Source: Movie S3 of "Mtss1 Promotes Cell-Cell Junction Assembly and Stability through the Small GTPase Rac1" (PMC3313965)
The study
The authors use Scc9 cells, a human head and neck squamous carcinoma line, to test what the protein Mtss1 (Missing in Metastasis, a putative metastasis suppressor) does in cell-cell junctions and cell movement. They compare Scc9 cells with Scc9 cells stably over-expressing Mtss1-GFP (about 3-fold over endogenous Mtss1).

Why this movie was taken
It is a scratch wound assay under conditions meant to remove cell-cell junctions. Cells were grown to confluence, switched overnight to calcium-free KSFM medium to disassemble the junctions, then wounded with a pipette tip and followed by time-lapse over 24 hours. Left panel: Scc9 cells. Right panel: Mtss1-GFP expressing Scc9 cells. The images are greyscale transmitted light (they look like phase contrast); no fluorescence is shown. The cell-free band across each panel in the first frame is the wound. There are 145 frames, so about 10 min apart if evenly spaced over the 24 h. No clock or scale bar is visible and the scale is not given.

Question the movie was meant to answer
How do the cells and the wound change over time in each panel, and does Mtss1-GFP expression make any difference under these conditions?

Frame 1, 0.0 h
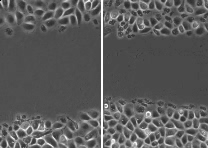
Scc9 cells are squamous carcinoma cells that normally adhere through cadherins, which need extracellular calcium to bind a neighbour's cadherins and couple the two actin cortices. At a wound, epithelial cells usually polarise toward the free space, push out Rac- and Arp2/3-driven lamellipodia, grip the substrate through integrins and pull neighbours along through their junctions. Mtss1 has an I-BAR domain that binds curved, phosphoinositide-rich membrane and a WH2 motif that binds actin monomers, so it could act at junctions, at the leading edge, or both. Overnight calcium removal should take out the junctional route, leaving any effect of extra Mtss1 on each cell's own motility.

Both sheets have just been scratched and have not begun to respond: the margins are abrupt, with no clear lamellipodia or cells out in the gap. Dark, granular, shrunken cells along the edges are probably casualties of the pipette tip. The cells remain crowded and polygonal, with bright phase seams between them; these fit weakened contacts, but phase contrast cannot show whether cadherins have disengaged. The Mtss1-GFP cells look somewhat more tightly packed and face a narrower wound, so edge advance will be a fairer comparison than time to closure.

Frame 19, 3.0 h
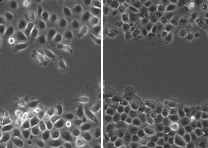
The Scc9 cells have begun to invade the wound largely as individuals, as expected if calcium removal has weakened cadherin coupling. One cell bulged from the upper margin by about 0.5 h, and by 3 h a few ragged-edged or spindle-shaped cells have bare substrate around them. Behind them the upper sheet has loosened, with wider spaces between cell bodies. The lower margin lagged: bright, rounded cells crowded there until elongated cells broke out at 2.5-3 h. Integrins can grip with magnesium, so crawling can continue without cadherin adhesion.

The Mtss1-GFP cells have advanced much less. Their upper margin has only just begun to fray, and their lower one, from about 2 h, extends a few broad, thin lamellae, so protrusion itself is not blocked. Extra Mtss1 may slow the turning of protrusion into movement, or may preserve some residual cohesion, but tighter packing and the damaged cells still lining the edge could also hold them back.

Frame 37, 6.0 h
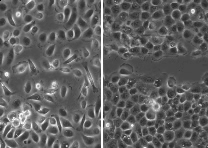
The Scc9 cells have now bridged their wound by scattering. Elongated, ragged-edged cells left both margins at 3.5-4.5 h, many lying sideways or obliquely to the wound, and by 5.5-6 h cells from the two sides mingle with no continuous gap left. Bare substrate still surrounds most of them, so the wound is populated, not sealed. This fits independent crawling with little cadherin restraint. Several bright, rounded cells within the gap are loosely attached, dividing or dying; phase contrast cannot say which.

The Mtss1-GFP cells were delayed, not immobilised: both margins advance clearly, especially after 4.5 h, leaving a narrow open band. They move mostly as packed, continuous fronts edged with broad, smooth lamellae, with few cells breaking away. Damaged cells therefore no longer explain much of the difference. Extra Mtss1 may favour broad protrusion over scattering, or calcium-independent or residual contacts and crowding may keep neighbours together. Because the Scc9 wound was wider yet was bridged first, starting width cannot explain their lead.

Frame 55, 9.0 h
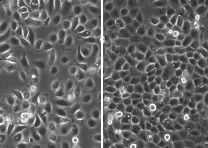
The Mtss1-GFP cells have closed their wound as a continuous sheet, so their early lag did not persist. Their fronts speed up, narrowing the gap sharply by 6.5 h and meeting across most of it by 7 h. Thin spread cells fill the last spaces by about 7.5-8 h, and by 9 h no seam remains. Small openings appear in the upper sheet behind the advancing front, so this packing need not mean strong junctions. Bright, round cells differ in fate: one beside the closing seam rounds up by 6.8 h, becomes two-lobed at 7.2 h and dims by 7.5 h, probably a division, while a small one toward the outer edge stays single and bright throughout, so it is more likely loosely attached or dying.

The Scc9 cells keep moving and changing shape, but bare patches open and refill without lasting closure. This suggests that individual motility disperses them without packing them together.

The earlier Scc9 lead therefore applies to bridging, not sealing. Extra Mtss1 does not prevent efficient migration here; its higher density and narrower wound could explain the earlier sealing without better motility or residual adhesion.

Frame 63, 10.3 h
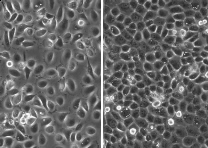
The Mtss1-GFP sheet is settling rather than migrating into space: its cells stay packed and polygonal, still changing neighbours, and those in the upper sheet fill the thin opening left behind the advancing front. That opening was therefore temporary, not progressive loss of cohesion. Cells are probably also dividing: one large, bright, round cell lengthens by 9.2 h and gives two smaller bright bodies by 9.5 h, as expected for cytokinesis after mitotic rounding. Division can add cells, but it is too sparse here to account for the closure by itself.

The Scc9 cells keep redistributing as individuals. They fill the large bare patch in the former wound by about 10.2 h, while smaller spaces remain between cells. One spindle-shaped cell draws out a long, thin process at 9.5-9.8 h that is much shorter by 10.3 h, probably a tail slow to release its adhesions. This fits random crawling, perhaps with mutual repulsion, evening out density. The panels still differ in packing, which Mtss1, starting density, or both could explain.

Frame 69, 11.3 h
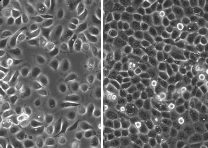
The Scc9 cells still crawl without holding a stable arrangement. The bare patch that had filled by 10.2 h reopens, and from about 10.7 h cells draw apart across the former wound while others crowd beside it, leaving broad clear spaces by 11.3 h. The earlier evening-out was therefore temporary, as expected if weak adhesion lets neighbours separate as easily as they meet. A bright pair at 10.8 h flattens into two small adjoining cells by 11.3 h, probably daughters spreading after division.

The Mtss1-GFP sheet stays closed, although its cells continue to change shape and neighbours. Several single round cells stay bright and undivided for the whole hour while shifting over or within the sheet, so roundness alone does not mark mitosis here; some of these cells are more likely loosely attached or dying. The sheet's persistence fits residual cohesion or simple crowding, and cannot tell which Mtss1 affects.

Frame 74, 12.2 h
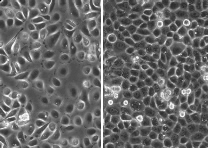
The Mtss1-GFP cells hold a closed sheet while individual cells are turned over within it. One spread cell rounds up by about 11.7 h, stays round, then broadens into a two-lobed bright body by 12.2 h, which fits mitotic rounding followed by cytokinesis. In the upper sheet another round cell loses its smooth outline at 11.7 h, resolves into two adjoining bright bodies by 11.8-12.0 h and dims by 12.2 h; this is probably also a division, with brief blebbing on the way, though phase contrast cannot exclude death. A bright cluster lower in the sheet turns rough and granular by 12.2 h, which looks more like blebbing. No lasting hole opens around any of them, so neighbours probably absorb these local changes through crowding, residual adhesion or both.

The Scc9 cells still trade places without closing up. Cells gather in the open space beneath the upper group, while clear areas persist or shift elsewhere in the former wound. One elongated cell draws its body away and leaves a progressively thinner tail, as expected when rear adhesions release slowly. Spindle shapes can also be brief: a slender pair in the wound is gone by 11.7 h.

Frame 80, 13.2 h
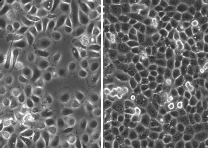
The Mtss1-GFP sheet adjusts quickly when cells within it divide. A large, well-spread cell pulls into a bright sphere between 12.2 and 12.3 h, and neighbours occupy the space it gives up without leaving a hole. It stays round for roughly half an hour, loses its smooth outline by 13.0 h and is elongated and lobed by 13.2 h, consistent with mitotic rounding and then cytokinesis. At the side of the sheet a second cell takes the same course: it contracts to a sphere from 12.3 h, lengthens by 12.8 h and is a clear pair of bright bodies by 13.0 h. The two-lobed body of 12.2 h stays bright for most of the hour, and one lobe dims and broadens by 13.2 h, as if its daughters are slow to reattach. A sphere toward the outer edge remains single throughout, so it may simply be loosely attached.

The Scc9 cells leave their spaces open longer. The bare patch in the former wound shifts and broadens while another opens beneath the crowded, tapered cells of the upper group. That fits continued independent crawling, with lower density and weak cohesion both possible causes.

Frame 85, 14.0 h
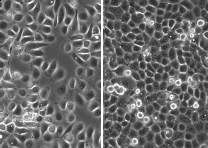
The Mtss1-GFP sheet keeps its closed packing while cells leave and probably re-enter the spread state. A large, flat cell shrinks from 13.2 h and becomes a bright sphere by 13.8 h, and its neighbours take up the vacated space. This fits mitotic rounding, but no division follows yet. In the upper sheet a polygonal cell goes further: it rounds up by 13.7 h and gives two adjoining bright bodies by 14.0 h, consistent with cytokinesis. Elsewhere, a bright pair dims and broadens from about 13.5 h, possibly daughters re-spreading. Other round cells seem to shift several cell widths within 10-20 minutes, too abruptly for ordinary crawling in a packed sheet, so they are probably loosely attached on top and cannot be used to count divisions. A bright sphere near the sheet's outer edge remains undivided.

The Scc9 cells exchange one opening for another. They narrow the middle of the bare patch, and tapered cells point into its upper part, yet clear areas open beside and below it. A bundle of spindle cells thins to a strand, consistent with slow tail release. Active motility still produces no lasting packing.

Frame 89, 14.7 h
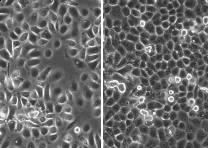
The Mtss1-GFP sheet takes rounded cells back as readily as it loses spread ones. A bright sphere in the lower sheet becomes two-lobed by 14.2 h, dims by 14.3 h and has largely flattened by 14.7 h, the clearest sequence here for cytokinesis followed by daughter re-spreading. A row of bright bodies nearby merges into a lobed chain and starts to flatten, perhaps daughters reattaching. Another sphere also flattens, but without visibly dividing, so rounding need not mean mitosis. Meanwhile a polygonal cell rounds up from 14.3 h, and its neighbours leave no gap. The sphere near the outer edge still has not divided.

The Scc9 cells enter the bare patch singly. One isolated cell crosses its upper part and another leaves the margin, while a tapered cell pointing inward shortens and withdraws, so protrusion does not commit a cell to advance. They fill much of a smaller opening to one side, but the main patch and the one below it remain; a cell beside the latter rounds up by 14.7 h, possibly for mitosis.

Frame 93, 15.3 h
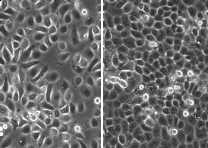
The Scc9 cells now shrink the main bare patch mostly by single-cell crawling. One cell on its margin advances steadily into the upper part behind a curved, ruffled edge, probably an actin-driven lamellipodium, while a previously isolated cell rejoins the opposite margin. The patch narrows but stays open, and given its history this may not last. Two spread cells become bright spheres between 14.8 and 15.0 h, quick enough for mitotic rounding; the sphere beside the lower opening is still undivided.

The Mtss1-GFP sheet remains closed as several cells regain substrate contact. The lobed pair low in the sheet largely flattens, and a broad, very thin cell spreads beside the bright chain, which itself narrows but stays bright. Two spheres in the upper sheet also dim and broaden without a clear two-cell stage, again showing that rounding need not mean division. Another, lower down, turns two-lobed at 15.2 h, possibly cytokinesis. Mtss1 over-expression evidently permits re-spreading, though crowding alone could explain the closed sheet.

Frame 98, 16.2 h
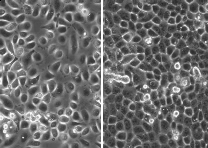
The Scc9 cells finally fill most of the main bare patch, but again at the cost of space elsewhere. Cells enter singly from several sides until only thin gaps remain there by 16.2 h, while a new clear area opens among tapered cells in the upper group from about 15.8 h. Cells also occupy much of the lower opening. Two bright spheres beside it broaden or become lobed after 15.8 h and lose most of their brightness by 16.2 h, probably re-spreading, perhaps after division.

The Mtss1-GFP sheet remains closed while its rounded cells take different courses. One sphere flattens by about 15.7 h, and a neighbouring pair resolves into one bright, lobed body and one broad, spreading cell. Low in the sheet, near its outer edge, a cell that had rounded only by 15.0 h becomes lobed and granular from 15.5 h and is still a granular cluster at 16.2 h, making death more likely than cytokinesis, though division remains possible. Dense packing still accommodates this turnover without showing whether Mtss1 is responsible.

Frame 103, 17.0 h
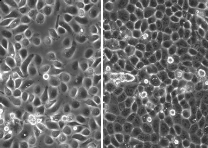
The Scc9 cells move their clear space upward while reducing it overall. They fill the lower opening almost completely by 17.0 h, but the clear space in the upper group spreads toward the former wound: from about 16.5 h cells draw apart between the two regions, leaving bare strips by 17.0 h while cells below stay closer together. A long spindle cell shifts its body to one end, dragging a narrowing tail, as expected of solitary crawling with slow rear release. Another cell becomes a bright sphere between 16.3 and 16.5 h, probably entering mitosis, but has not divided.

The Mtss1-GFP sheet stays closed through faster turnover. A bright, lobed body becomes two by 16.7 h, and both largely flatten by 17.0 h, consistent with cytokinesis and daughter re-spreading. An upper cell rounds at 16.3 h but dims and spreads from 16.7 h without a clear two-cell stage, so division is uncertain. A nearby granular cluster stays bright and never re-spreads, which favours death. Stable packing without stable individual cells again fits crowding, residual adhesion or both.

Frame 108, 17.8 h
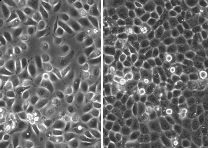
The Mtss1-GFP sheet remains closed while one cell low in it goes through a probable division. It rounds into a bright sphere between 17.0 and 17.3 h, lengthens by 17.7 h and becomes lobed and dimmer by 17.8 h, as expected of mitotic rounding followed by cytokinesis. Its neighbours leave no hole. The long, bright body at the side of the sheet pinches from 17.3 h into several separate bright bodies that stay unspread; this looks more like clustered, poorly attached cells coming apart than a single division. Another sphere near the middle brightens by 17.3 h but remains single.

The Scc9 cells again shift their free space rather than close it. Cells enter the upper strip singly and narrow it by 17.8 h, yet the former wound stays open around isolated cells, one of them flattening beside a thin tail. The sphere I took to be entering mitosis at 16.5 h is still undivided, making prompt division unlikely.

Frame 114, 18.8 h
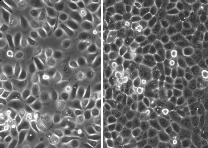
The Mtss1-GFP sheet completes the fast, probable division seen low in it: the lobed body dims from about 18.3 h and has flattened by 18.7 h without leaving a gap. This supports cytokinesis followed by daughter re-spreading, roughly 1.5 h after rounding began. Another cell in the upper sheet rounds brightly by 18.3-18.5 h, then turns dim and irregular by 18.8 h; that could be division or blebbing. Several other spheres persist undivided, so bright cells still cannot be counted as mitoses.

The Scc9 cells enter the former wound from below and fill much of its middle, leaving a bare strip above, while another clear area opens lower down as neighbours draw apart. The long-rounded sphere I doubted would divide gains a dimmer partner at 18.2-18.3 h, but then persists as a compact, bright body that is lobed by 18.8 h. Late division is possible, as are blebbing and poor attachment. Two other cells round up, by 18.0 and 18.5 h, without dividing clearly. Motility and turnover continue in both lines; only their packing differs consistently, and density could explain that.

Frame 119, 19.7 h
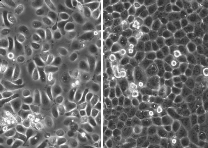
The Mtss1-GFP sheet remains closed while several cells round up in quick succession. One beside the bright spheres low in the sheet rounds between 18.8 and 19.2 h and is lobed and dimmer by 19.7 h. Another, higher up, becomes a bright sphere by 19.3 h, then granular and dim by 19.7 h. Both could be starting cytokinesis, but neither shows clear daughters, so blebbing remains possible. A dim, irregular body in the upper sheet, probably the cell left ambiguous at 18.8 h, narrows and ends as two small bright bodies; without re-spreading, this could be division or death. Neighbours again leave no gap.

The Scc9 cells spread into most of the bare upper strip, but draw apart toward the top and in the lower former wound, leaving new clear areas. Their long-rounded, lobed body lengthens from 19.0 h yet stays bright and does not flatten, so neither reattachment nor a completed division is shown. A nearby sphere breaks into small bright bodies between 19.3 and 19.7 h, from abnormal or normal division, or blebbing.

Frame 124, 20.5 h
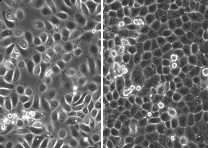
The Mtss1-GFP sheet carries one cell through a quick probable division. Low in the sheet a cell rounds up by 19.8-20.0 h, becomes two-lobed at 20.2 h and lengthens and dims by 20.5 h, as expected of cytokinesis followed by re-spreading. This is faster than the example at 17.0-18.7 h. Two other cells round up by 20.5 h, and neighbours leave no holes. In the upper sheet, the two small bright bodies I left open at 19.7 h broaden and dim after 20.2 h, so they may be reattaching daughters.

The Scc9 cells enter the main bare patch singly without filling it. A spindle cell pulls in its long rear and settles as a compact oval inside the margin, while another shortens and moves in opposite. One long-rounded sphere turns two-lobed at 20.0 h and starts flattening, probably late division. The elongated body nearby stays bright and unspread, and the fragments of the sphere that broke up never spread, which favours death for the fragments.

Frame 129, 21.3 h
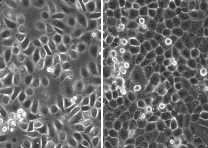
The Scc9 cells regroup without filling their wound. Near the main bare patch, two cells from its margin and two inside it converge into a loose cluster by 21.3 h, leaving clear space beside them. Another cell in the patch flattens into a thin, nearly circular disc by 21.0 h, then becomes faint around a small bright centre. It barely travels, as expected of unpolarised spreading, though failing attachment is possible. The upper clear area also persists.

The Mtss1-GFP sheet stays closed. The cell lengthening low in it loses its brightness by about 21.0 h, which supports re-spreading, although I cannot resolve two daughters. Loosely attached cells still mimic mitosis: one sphere leaves its bright partner after 21.0 h and drifts over the sheet, while two separate spheres touch by 20.8 h and become one compact bright body by 21.2 h, the reverse of cytokinesis, probably through clumping or overlap. Another cell rounds up by 21.2 h; its neighbours leave no gap.

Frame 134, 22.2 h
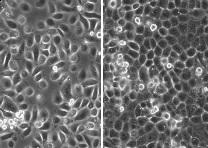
The Mtss1-GFP sheet stays closed through another fast probable division, this time in its middle. A long, spread cell draws in its edges from about 21.5 h, is a bright sphere by 21.8-22.0 h and resolves into two dimmer, adjoining bodies by 22.2 h, consistent with mitotic rounding and cytokinesis. Small polygonal neighbours close around its former area, and a very broad, thin cell beside it narrows, so spread area is probably redistributed under crowding. Lower down, one sphere turns dim and granular by 21.5 h without clearly re-spreading, leaving division or blebbing possible. Another sphere drifts across the upper sheet, again indicating loose attachment.

The Scc9 cells still leave the main patch open; cells only partly enter the upper clear area. The thin disc in the patch shrinks to a small bright body by 21.5 h and stays compact to 22.2 h, so the cell has at least temporarily lost most of its hold on the substrate.

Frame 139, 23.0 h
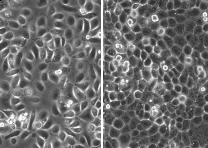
The Mtss1-GFP sheet stays closed through another probable division and a quick rounding that does not end in one. Low in the sheet, a bright sphere becomes lobed at 22.5 h, shows two dimmer adjoining bodies by 22.7 h and has largely flattened by 23.0 h, as expected of cytokinesis and daughter re-spreading. In the upper sheet, an elongated cell rounds up between 22.3 and 22.5 h, shrinks, then dims and broadens without two cells appearing, so this may be transient loss of attachment. The pair in the middle seen at 22.2 h dims as a single elongated outline; re-spreading fits, but I cannot resolve separate daughters. Another sphere, toward the outer edge, lengthens by 23.0 h, possibly starting cytokinesis.

The Scc9 cells enter the main bare patch and even out their spacing above it, yet remain separated by clear substrate. A separate spread cell appears beside the small bright body by 22.5 h, while that body itself flattens after 22.7 h and is thin and elongated by 23.0 h, so its loss of attachment was probably temporary.

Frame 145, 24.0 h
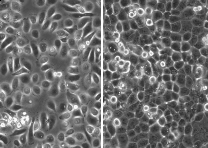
The Scc9 cells end the 24 h dispersed and motile but without lasting closure: they draw apart in two places, opening one clear area by about 23.5 h and another above it by 23.8 h, while the main patch stays partly bare. In that patch the thin cell fades to a flat disc around a small bright centre by 24.0 h, much as at 21.3 h; it hardly moves meanwhile, so it probably alternates between spreading and retracting in place.

The Mtss1-GFP sheet remains closed. A sphere low in it becomes two-lobed at 23.2 h and flattens by 23.5 h, and another toward the outer edge gives two bodies by 23.3-23.5 h that dim by 23.7 h; both fit cytokinesis and re-spreading. Two spread cells round up by 23.7 h, probably entering mitosis, and neighbours leave no gap.

Overall, extra Mtss1 accompanies a slower start, more cohesive advance and earlier sealing, so it does not block migration here. The Scc9 openings become smaller than at 9 h but never disappear. Unequal density and wound width prevent attributing these differences to Mtss1, and phase contrast cannot exclude residual junctions.

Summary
Scc9 cells crawl by protrusion and substrate adhesion; without calcium, cadherins should hardly couple neighbours. Both sheets begin with abrupt, damaged margins at 0 h. Scc9 cells enter the wound as scattered individuals by 3 h, when they have already filled about 40% of the clear area, and bridge it by about 5-6 h, but bare substrate remains between them. They keep exchanging places until 24 h, opening and refilling patches. The remaining clear area falls by at least half between 9 and 17 h, then stays roughly level, so closure progresses without completing. Elongated cells with slowly retracting tails indicate independent crawling.

Mtss1-GFP cells have filled only about 4% of their clear area by 3 h, extending broad, thin lamellae. They then advance as mostly packed fronts, especially after 4.5 h, meet across most of the wound by 7 h and fill it by about 7.5-8 h; at their peak they cover clear area faster than Scc9 cells do. Their polygonal sheet stays essentially closed, although cells round up, re-spread and probably divide or die within it (clear division sequences at about 12.3-13.8 and 14-14.7 h). A broad, faint, finely granular area near its outer edge at 24 h is probably a very thin cell, though I cannot exclude a small opening.

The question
The movie answers this partly. Both lines repopulate their wounds, so Mtss1-GFP does not block migration in low calcium. The 3 and 6 h frames show a slower start and more continuous advance with Mtss1-GFP, while Scc9 cells scatter and bridge a wider wound first. The 9 h frame shows the Mtss1-GFP wound sealed and the Scc9 area only populated; 11.3-24 h shows this packing difference persisting. Thus the lines differ, but the ranking depends on whether one scores bridging or sealing. In the companion scratch movie without the calcium-free switch (Movie S2), Scc9 cells close their wound by about 20 h whereas more than half of the Mtss1-GFP wound is still open near the end. The lasting delay there is absent here, which fits an effect of Mtss1 that needs junctions. Elsewhere, MTSS1 lies with E-cadherin and actin at epithelial junctions [PMC10173786]. One field each, with unequal density and wound width, and no view of the junctions, cannot prove this.

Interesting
1. Mtss1-GFP cells advance together despite calcium removal, first lagging, then accelerating. Residual adhesion, altered lamellae or crowding could explain this. I am confident of the pattern, not its cause. Density-matched wounds with E-cadherin staining, EGTA, and Mtss1 I-BAR or WH2 mutants would separate these.

2. Scc9 cells repeatedly open and refill gaps (11.3, 15.3 and 19.7 h), even as the gaps shrink overall. Weak adhesion, mutual repulsion on contact, or simply low density could do this. I am confident of the gaps; repulsion is a guess. Tracking paired collisions at matched densities, with and without calcium, would test it.

3. Rounded cells follow different courses: some probably divide, others re-spread without visible division, drift or become granular. Rounding therefore cannot be scored as mitosis, and low calcium may loosen substrate attachment. I am fairly sure of the mixed behaviour, less sure of individual fates. Histone-labelled nuclei, a caspase reporter and calcium restoration would resolve them.

